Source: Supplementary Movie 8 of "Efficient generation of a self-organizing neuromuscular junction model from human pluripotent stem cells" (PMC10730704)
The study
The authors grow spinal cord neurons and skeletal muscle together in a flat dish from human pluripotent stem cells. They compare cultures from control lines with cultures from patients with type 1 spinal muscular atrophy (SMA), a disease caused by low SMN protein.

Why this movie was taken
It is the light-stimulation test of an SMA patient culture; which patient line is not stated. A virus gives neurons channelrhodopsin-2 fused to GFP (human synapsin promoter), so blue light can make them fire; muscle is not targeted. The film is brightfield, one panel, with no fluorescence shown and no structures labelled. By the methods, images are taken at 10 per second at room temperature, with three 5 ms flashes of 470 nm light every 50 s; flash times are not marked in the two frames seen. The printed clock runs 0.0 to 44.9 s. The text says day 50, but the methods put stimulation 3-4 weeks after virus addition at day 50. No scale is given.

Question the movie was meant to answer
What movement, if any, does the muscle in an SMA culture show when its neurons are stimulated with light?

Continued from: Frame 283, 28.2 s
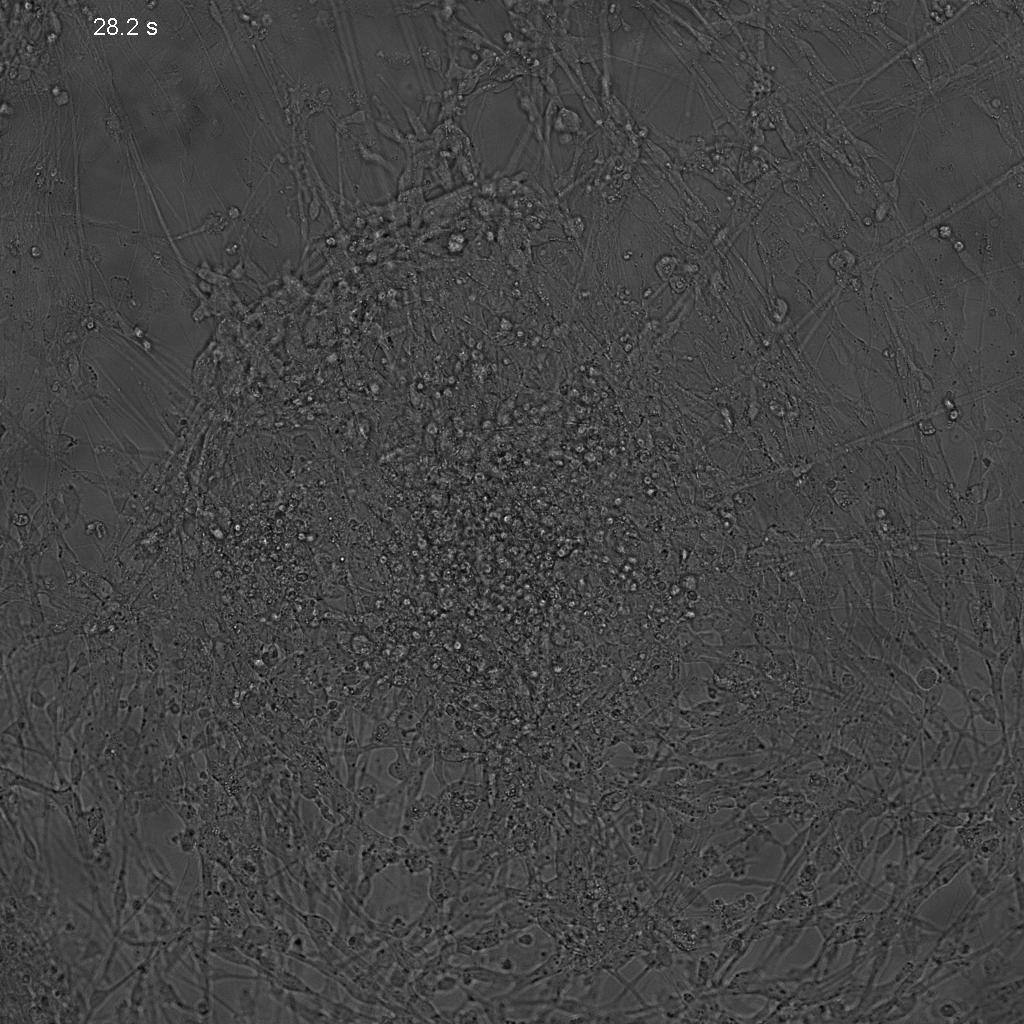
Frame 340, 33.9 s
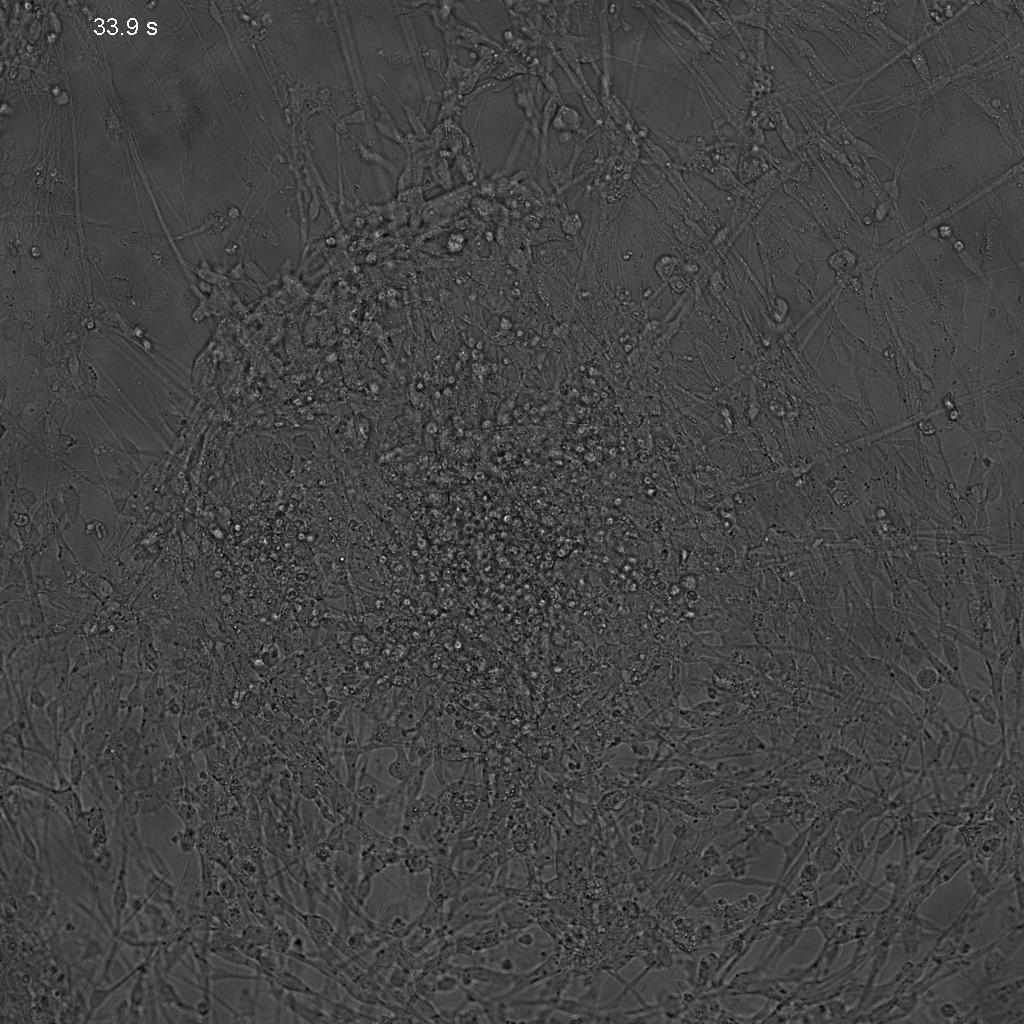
Five patches start contracting within about 0.2 s of 29.0 s, in the most tightly grouped burst so far in this culture. They are the group beyond the upper margin, the upper half of the mass, the strip along the upper right flank, the link to the right flank and the outermost lower-right mesh. The lower right flank does not join and is pulled in separately near 31.2 s. By then the patches are out of step again: over the rest of this 28.2 to 33.9 s interval the mass contracts near 31.8 s, the strip near 32.0 s, and the link about every 2.1 s. The upper group relaxes by 32 s and rests.

On the upper right flank, the strip's two ends move toward each other at each stroke, which identifies it as contracting muscle. The straight strands farther out stay still and could be axon bundles or inactive fibres. A flash could produce the 29.0 s burst, but occasional grouping of independent rhythms could as well.

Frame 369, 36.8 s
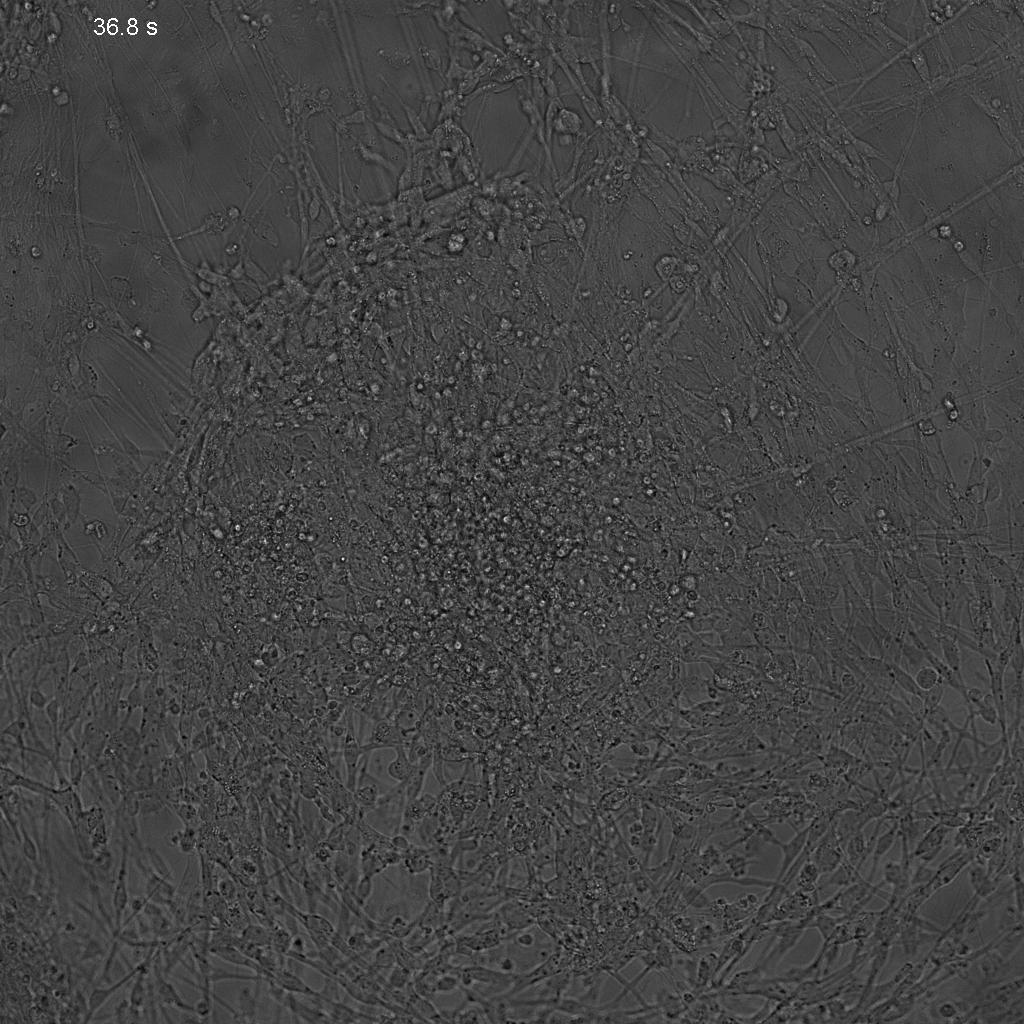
The muscle keeps contracting patch by patch between 33.9 and 36.8 s. The upper half of the mass draws together near 34.1 s and again near 36.4 s. The group beyond the upper margin, after about 3 s at rest, makes another full pull near 35.4 s and holds it. The strip along the upper right flank and the mesh low on the lower right flank shorten near 35.0 s, the link to the right flank near 35.3 s, and the main lower right flank is pulled toward the mass near 36.4 s.

The strands far out on the upper right stay straight, so force fades with distance from the active fibres. The upper group's pull moves several cells in one direction, too coordinated for focus change or a rocking cell. The mass now contracts every 2 to 3 s, more often than in the first 15 s, so excitation there has risen. More spontaneous nerve firing or more excitable muscle could explain that.

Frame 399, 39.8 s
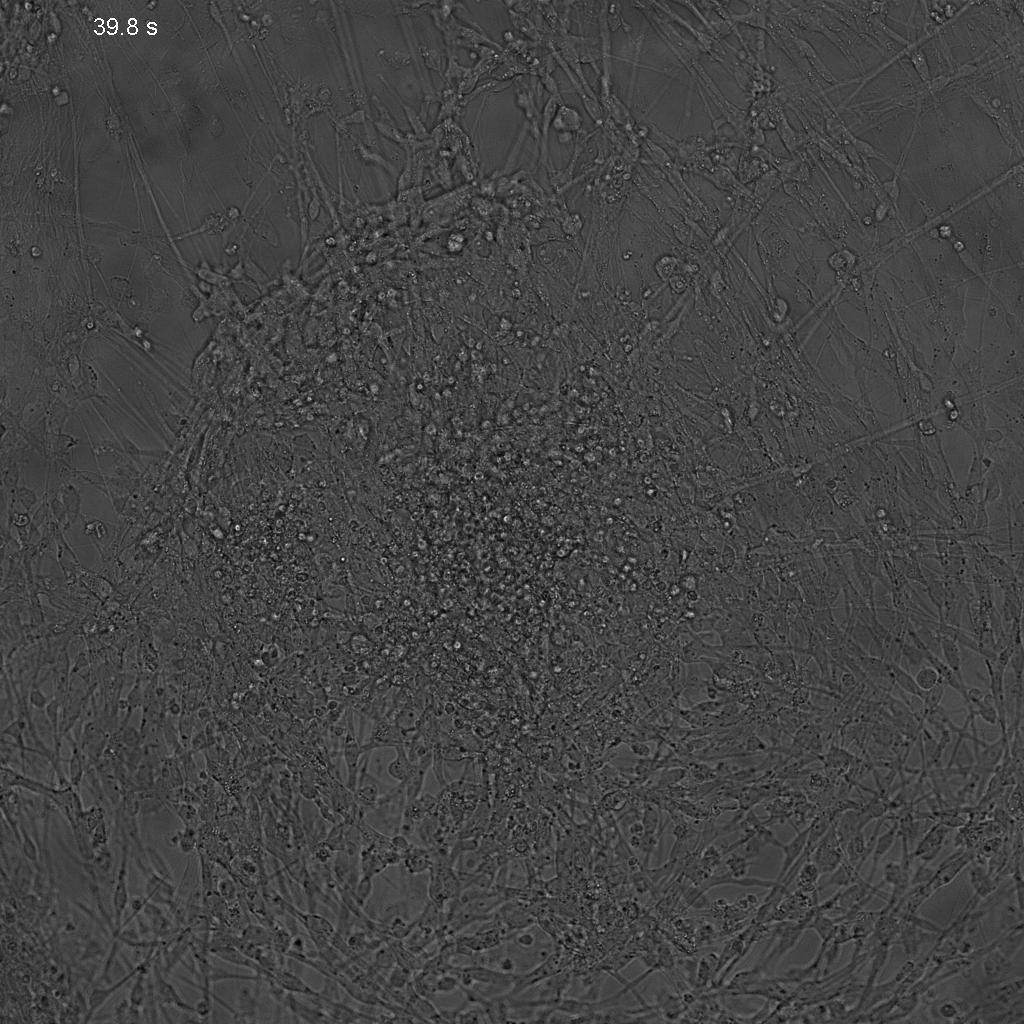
The group beyond the upper margin holds its contraction until about 38 s and then relaxes by 39.8 s, so the angular, displaced look of its rounded cell is the relaxed state and the fuller look the pulled state. The cell returns to the position it held between earlier pulls. Elsewhere the upper half of the mass contracts near 38.3 s, only about 2 s after its last stroke. The strip along the upper right flank shortens near 37.6 s, the mesh low on the lower right flank near 37.2 s, the link near 37.4 and 39.5 s, and the outermost lower-right mesh near 39.4 s. The main lower right flank eases back.

The upper group's contraction lasted close to 3 s, against about 1 s in the mass. Repeated firing that sums into a longer contraction, or slow calcium removal in less mature fibres, would both do this. The strands far out on the right remain still.

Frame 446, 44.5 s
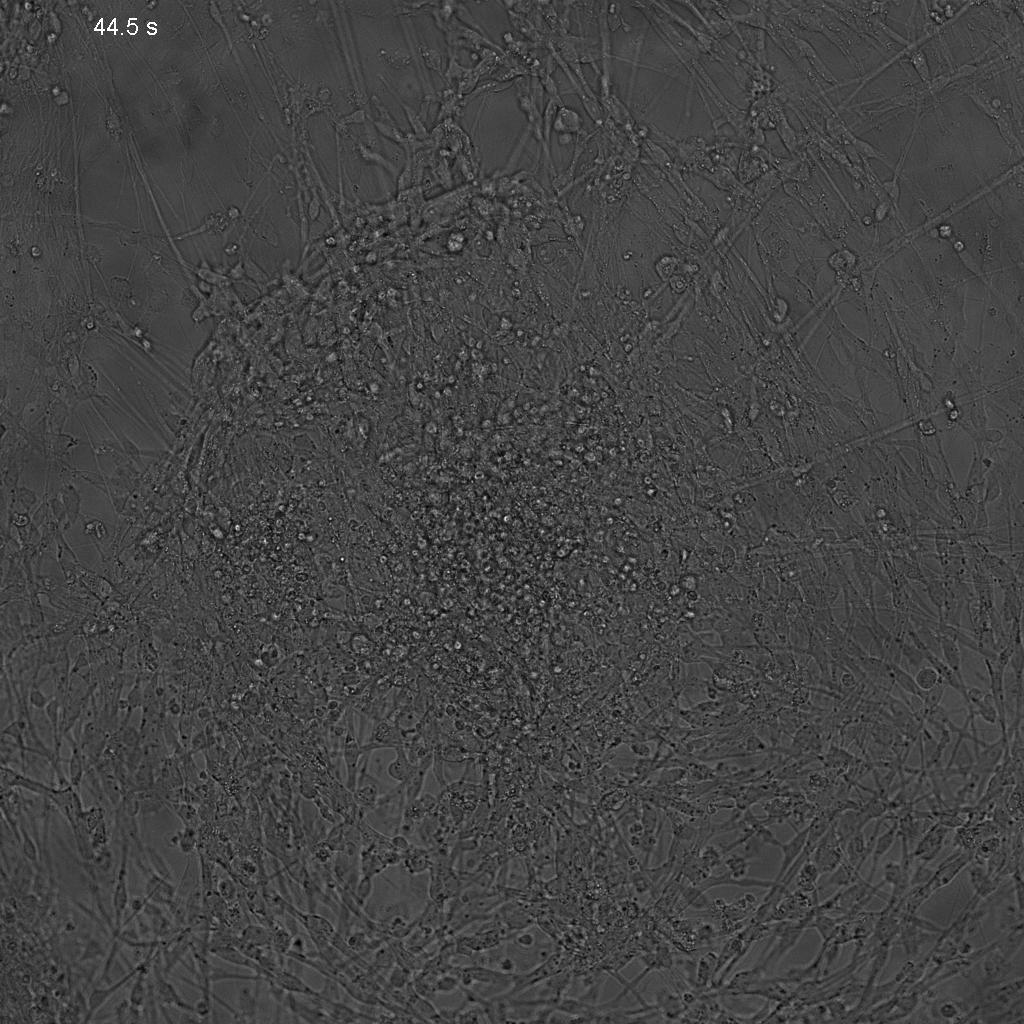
The muscle is still contracting in separate patches from 39.8 to 44.5 s. The upper half of the mass draws together near 41.6 s, one of its larger strokes. The lower right flank is pulled toward the mass near 42.8 s, after its longest pause so far, about 6 s, and the gaps there change shape with it. The link to the right flank keeps close to its two-second rhythm, and the strip along the upper right flank shortens near 40.4 and 43.3 s. The group beyond the upper margin rests for about 4 s and pulls again near 43.9 s, which is why its rounded cell looks fuller again.

Late strokes are about as large as early ones, so the fibres are not tiring. What is missing is a contraction shared by all the patches. In a stimulation test that points to light failing to bring the muscle under common control, through too little channelrhodopsin, weak axon firing or poor transmission at SMN-poor terminals. The muscle's own ability to shorten is not the missing link.

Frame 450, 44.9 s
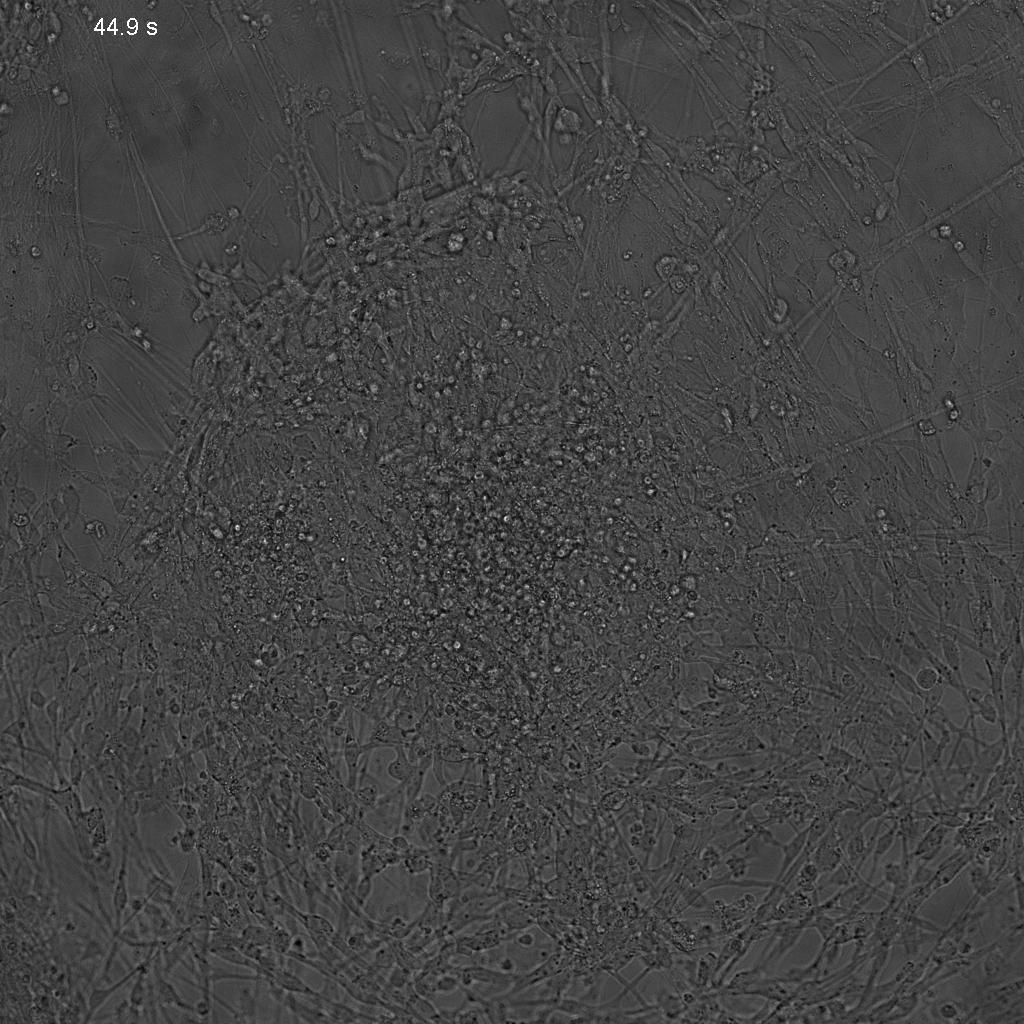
Most of the muscle is between strokes from 44.5 to 44.9 s, the end of the recording, but the culture is not at rest. The group beyond the upper margin is held near the end of the pull that began near 43.9 s. The lower right flank is easing back from its stroke at 42.8 s, the mesh lower on that flank is completing one begun near 44.4 s, and the outermost lower-right mesh is just starting another. The upper half of the mass is quiet.

The film therefore closes as it ran: fibres contract and relax patch by patch, each at its own time. Excitation and shortening work in these SMA fibres, but no contraction is shared across the culture, and nothing in the frames ties any stroke to light.

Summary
This culture tests a chain: light opens channelrhodopsin-2, the motor neuron fires, its terminal releases acetylcholine, and the muscle fibre depolarises, releases calcium and shortens. In brightfield only the last step is visible, as movement of fibres or of cells attached to them.

The muscle contracted throughout the 45 s, in at least six or seven separate patches. A link between the lower mass and the right flank beat about every 2.0 s, the outermost lower-right mesh every 2.4 s, a strip along the upper right flank every 2.8 s and the upper half of the central mass every 2 to 6 s. The lower right flank and the group beyond the upper margin contracted about every 5 s. Each stroke was a pull of about half a second and a slower return; most lasted 1 to 3 s in all. In three patches the two ends visibly converged. The largest strokes moved cells by about half a small cell's width. The left edge of the mass, the lower-left cells and the strands far out on the right stayed almost still.

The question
The muscle moved, but not together. Each patch kept its own rate. Near-simultaneous starts occurred around 11.7, 26.5 and 29.0 s, but over the whole film coincidences were about as common as chance predicts. The tightest, five patches within 0.2 s at 29.0 s, is unusual without being decisive.

The paper's optogenetic movie at day 75 (Supplementary Movie 4) looks quite different: almost the whole field contracts at once on an even beat, and curare greatly reduces it. The authors describe the SMA movie in the same way, as some spontaneous activity without synchronous contraction on stimulation.

Because flash times are unmarked, individual strokes could still be nerve-driven. The result fits a failure to couple light to muscle, and shows that the fibres themselves can shorten. It does not say whether the fault is in channelrhodopsin expression, axon firing, acetylcholine release at SMN-poor terminals or the muscle's receptors. In other work, motor neurons from SMA stem cells clustered acetylcholine receptors poorly on muscle (PMC4400613).

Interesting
First, the patches may pace themselves. Stem-cell-derived myotubes can contract spontaneously without neurons (PMC5760720), yet in another human model spontaneous twitches were driven by motor nerve and stopped by blocking acetylcholine receptors (PMC8175425). SMA motor neurons can also be hyperexcitable (PMC4507262). I am confident of the rhythms and unsure of their source. Adding curare, then tetrodotoxin, to this culture would separate nerve-driven from muscle-driven beats.

Second, patches differ in how long they stay contracted: about 1 s in the mass and close to 3 s beyond the upper margin. Repeated firing or slow calcium removal could explain this. Calcium imaging of both patches would tell them apart.

Third, the mass sped up, from a contraction about every 3.2 s to every 2.5 s, while the link slowed slightly. Rising excitability, warming or accumulated effects of light could do this; I have low confidence in any of them. A recording with flash times marked, and one with no light, would test it.

